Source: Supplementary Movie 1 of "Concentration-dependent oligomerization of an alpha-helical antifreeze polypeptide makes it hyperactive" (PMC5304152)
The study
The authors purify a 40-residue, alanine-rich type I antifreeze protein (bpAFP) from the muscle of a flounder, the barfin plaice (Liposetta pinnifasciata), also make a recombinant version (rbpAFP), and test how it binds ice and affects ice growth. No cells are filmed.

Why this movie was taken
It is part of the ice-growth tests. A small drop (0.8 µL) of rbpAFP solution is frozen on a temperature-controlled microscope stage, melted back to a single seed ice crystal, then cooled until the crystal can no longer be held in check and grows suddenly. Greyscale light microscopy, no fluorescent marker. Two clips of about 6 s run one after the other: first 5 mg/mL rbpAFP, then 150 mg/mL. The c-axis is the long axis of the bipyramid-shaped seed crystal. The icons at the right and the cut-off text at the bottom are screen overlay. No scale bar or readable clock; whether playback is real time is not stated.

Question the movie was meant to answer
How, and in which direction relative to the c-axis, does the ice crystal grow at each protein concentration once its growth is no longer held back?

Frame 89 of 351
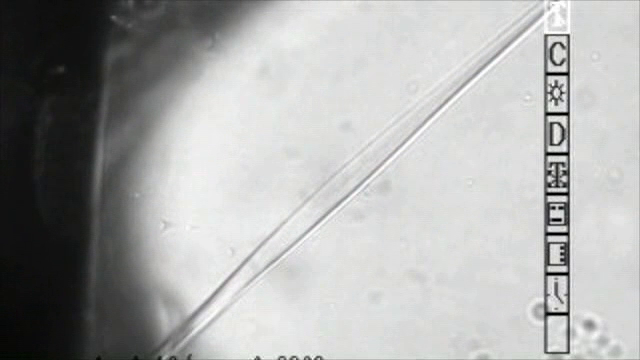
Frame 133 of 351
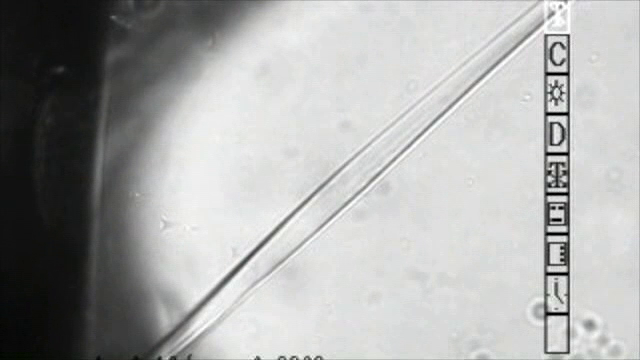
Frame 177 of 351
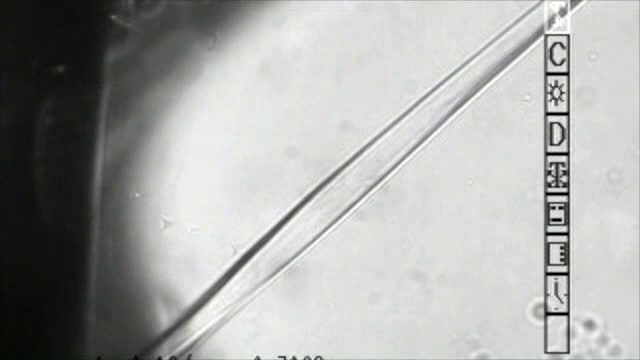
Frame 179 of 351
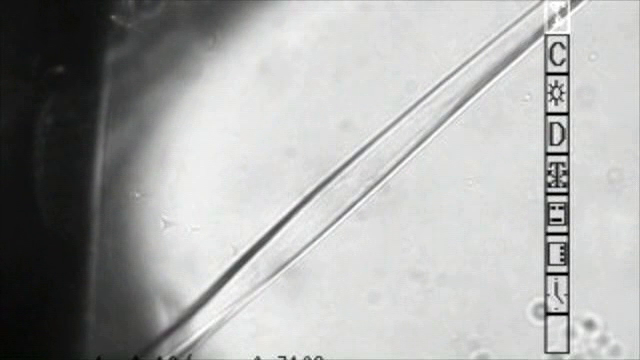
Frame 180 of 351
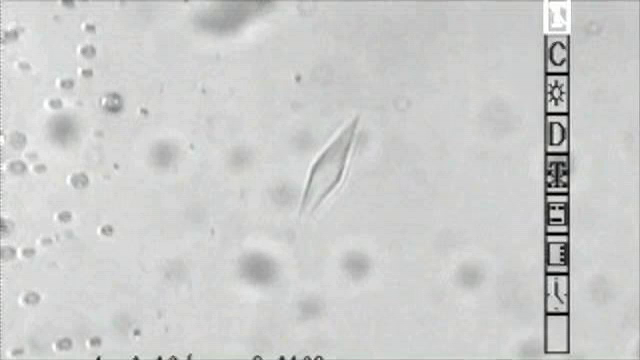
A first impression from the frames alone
Escape switches from the c-axis at low concentration to across the c-axis at high concentration. Seen: at 5 mg/mL both tips shoot out along the long axis as a smooth needle (about frames 52-66). At 150 mg/mL the tips stay put, and dark, rough ice leaves the waist almost perpendicular to that axis (frames 261-282). Known: moderately active fish AFPs usually burst along c, hyperactive ones across it. Inference: denser or faster coverage of the tips, peptide association, or deeper supercooling before failure could each produce the switch. This is the event the experiment was made to test, so the direction is clear but the mechanism is open, with one crystal per dose.

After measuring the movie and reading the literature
Antifreeze dose changes which way ice bursts
In one filmed crystal at each dose, ice in a dilute flounder antifreeze solution escaped as a smooth needle from both tips, while ice in a 30-times stronger solution broke out sideways from its waist; the source paper itself reports and draws this contrast.

What could not be tested comes first. There is one filmed crystal per dose, no intermediate dose, and no readable failure temperature. Direction can be seen; its cause cannot.

An ice crystal in antifreeze solution is held in check until cooled too far, then bursts. The direction shows which faces were least protected.

In the one crystal at 5 mg/mL, the seed lies at 48 degrees and the first new ice at 47-48 degrees. Boxes beyond both tips exceed their pre-burst maximum by frame 54, while flank boxes stay at background. In the one crystal at 150 mg/mL, nothing changes until frame 260, when a dark spot appears at one waist corner. Ice then runs out at 146-150 degrees. The lower-tip box never leaves its pre-burst range through frame 271, and the upper one does so only at 268.

Three measurements limit the simple wording. The seed axis in clip 2 depends on the method, so the angle is about 80-100 degrees, not an exact right angle. The breach is one-cornered, with the other arm some frames later. Afterwards dark material spreads along projected c on one side, at about 6 pixels per frame against mostly 34-53 sideways. A tilted disc in projection could do this; I cannot separate it from true growth.

It is not new. The abstract, Results, Fig. 2c,d and movie legend state and draw the same two directions. Fig. 2c looks like another low-dose crystal; Fig. 2d is the filmed one. The paper reports at least three repeats for hysteresis, but no count of burst directions. A later paper describes a dose-dependent burst pattern in a fungal protein, and the two patterns themselves are accepted signs of weak and strong basal-plane binding.

Better tip protection at high dose is the likeliest cause, and the authors propose tetramers. That remains open. Whole-surface labelling is reached at 0.1 mg/mL, yet 5 mg/mL still bursts along c. Tetramer was measured at that same 5 mg/mL, at 2.7%. Hysteresis also differs, about 0.5 against 2.3 C, so dose and supercooling are confounded. Other proteins that keep their direction across doses argue against temperature alone.

Verdict: observation confirmed, for one crystal per dose. The reader's mechanisms were a fair list; none is settled here. Next: count burst directions at several doses with failure temperature logged, and run ultracentrifugation at 150 mg/mL.

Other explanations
1. Tetramers supply the basal protection (authors' hypothesis; a sub-case of the best explanation). About 30%. FOR: sedimentation at 5 mg/mL, 4 C finds 2.7% tetramer and a trace of octamer; the related four-helix protein Maxi is hyperactive. AGAINST: the run was at the dose that bursts along c and none is reported at 150 mg/mL; circular dichroism showed no critical monomer-oligomer transition at 0.01-0.5 mg/mL. UNTESTED at the high dose.
2. Deeper supercooling at failure sets direction whatever the coverage. About 20%. FOR: hysteresis about 0.5 C at 5 against about 2.3 C at 150 mg/mL, so dose and supercooling are confounded; supercooling is known to set how rough a burst looks. AGAINST: hyperactive TisAFP8 bursts sideways at both doses and TisAFP6 bursts along c even at 0.1 mM. Those are other proteins. UNTESTED here: the overlay cannot be read.
3. A defect or debris at one waist corner of this seed. About 13%. FOR: ice leaves one corner first, only one high-dose crystal is shown, and the paper gives no count of burst directions. AGAINST: the opposite arm runs collinear; the authors state the pattern as general for this dose.
4. Codec, splice or drift artefact. Under 2%. Onset precedes the codec blocks and pre-burst frames are still.

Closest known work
Nearest: PMC5304152 (source, opened in full): the identical finding; nothing of the direction switch is left as new.
PMC7966756 (opened in passages): fungal TisAFP7 bursts normal to c at 0.23 mM but grows as a bipyramid at 0.01 mM, under a heading on concentration-dependent bursting. Same kind of switch; different protein, lower doses, published after the source (2021).
PMC3481565 (opened in passages): moderate proteins usually burst from the tips along c, hyperactive ones normal to c, and burst form depends on supercooling. Same two patterns, compared between proteins.
PMC7175324 (opened in passages): same species' AFP I and also AFP II show dose-dependent basal binding; says AFP I-III generally burst from two tips. This does not fit easily with the high-dose burst here; no burst dose series seen in the passages.
PMC4233703 (opened in passages): plane accumulation and exposure time explain hysteresis differences; other proteins.
PMC6374469 (opened in passages): uses barfin plaice AFP I in recrystallization and reports the entirely illuminated plane pattern only for Tis8; no burst result seen.
Left as new: only a one-crystal detail (single-corner onset, one-sided later spread).

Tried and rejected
Overlay as temperature or clock: only digit tops show and they run in no readable order, so failure temperature could not be compared. The first overlay script failed. Tip tracking by cross-axis spread in clip 1 failed because the dark drop edge passed the threshold at all times; replaced by difference images and boxes with a pre-burst control. A single exact burst angle for clip 2: rejected, because three ways of fitting the seed axis disagree by up to 17 deg. Physical speeds: not given, as playback rate and clip 1 scale are unknown. Codec or splice artefact as cause: rejected.

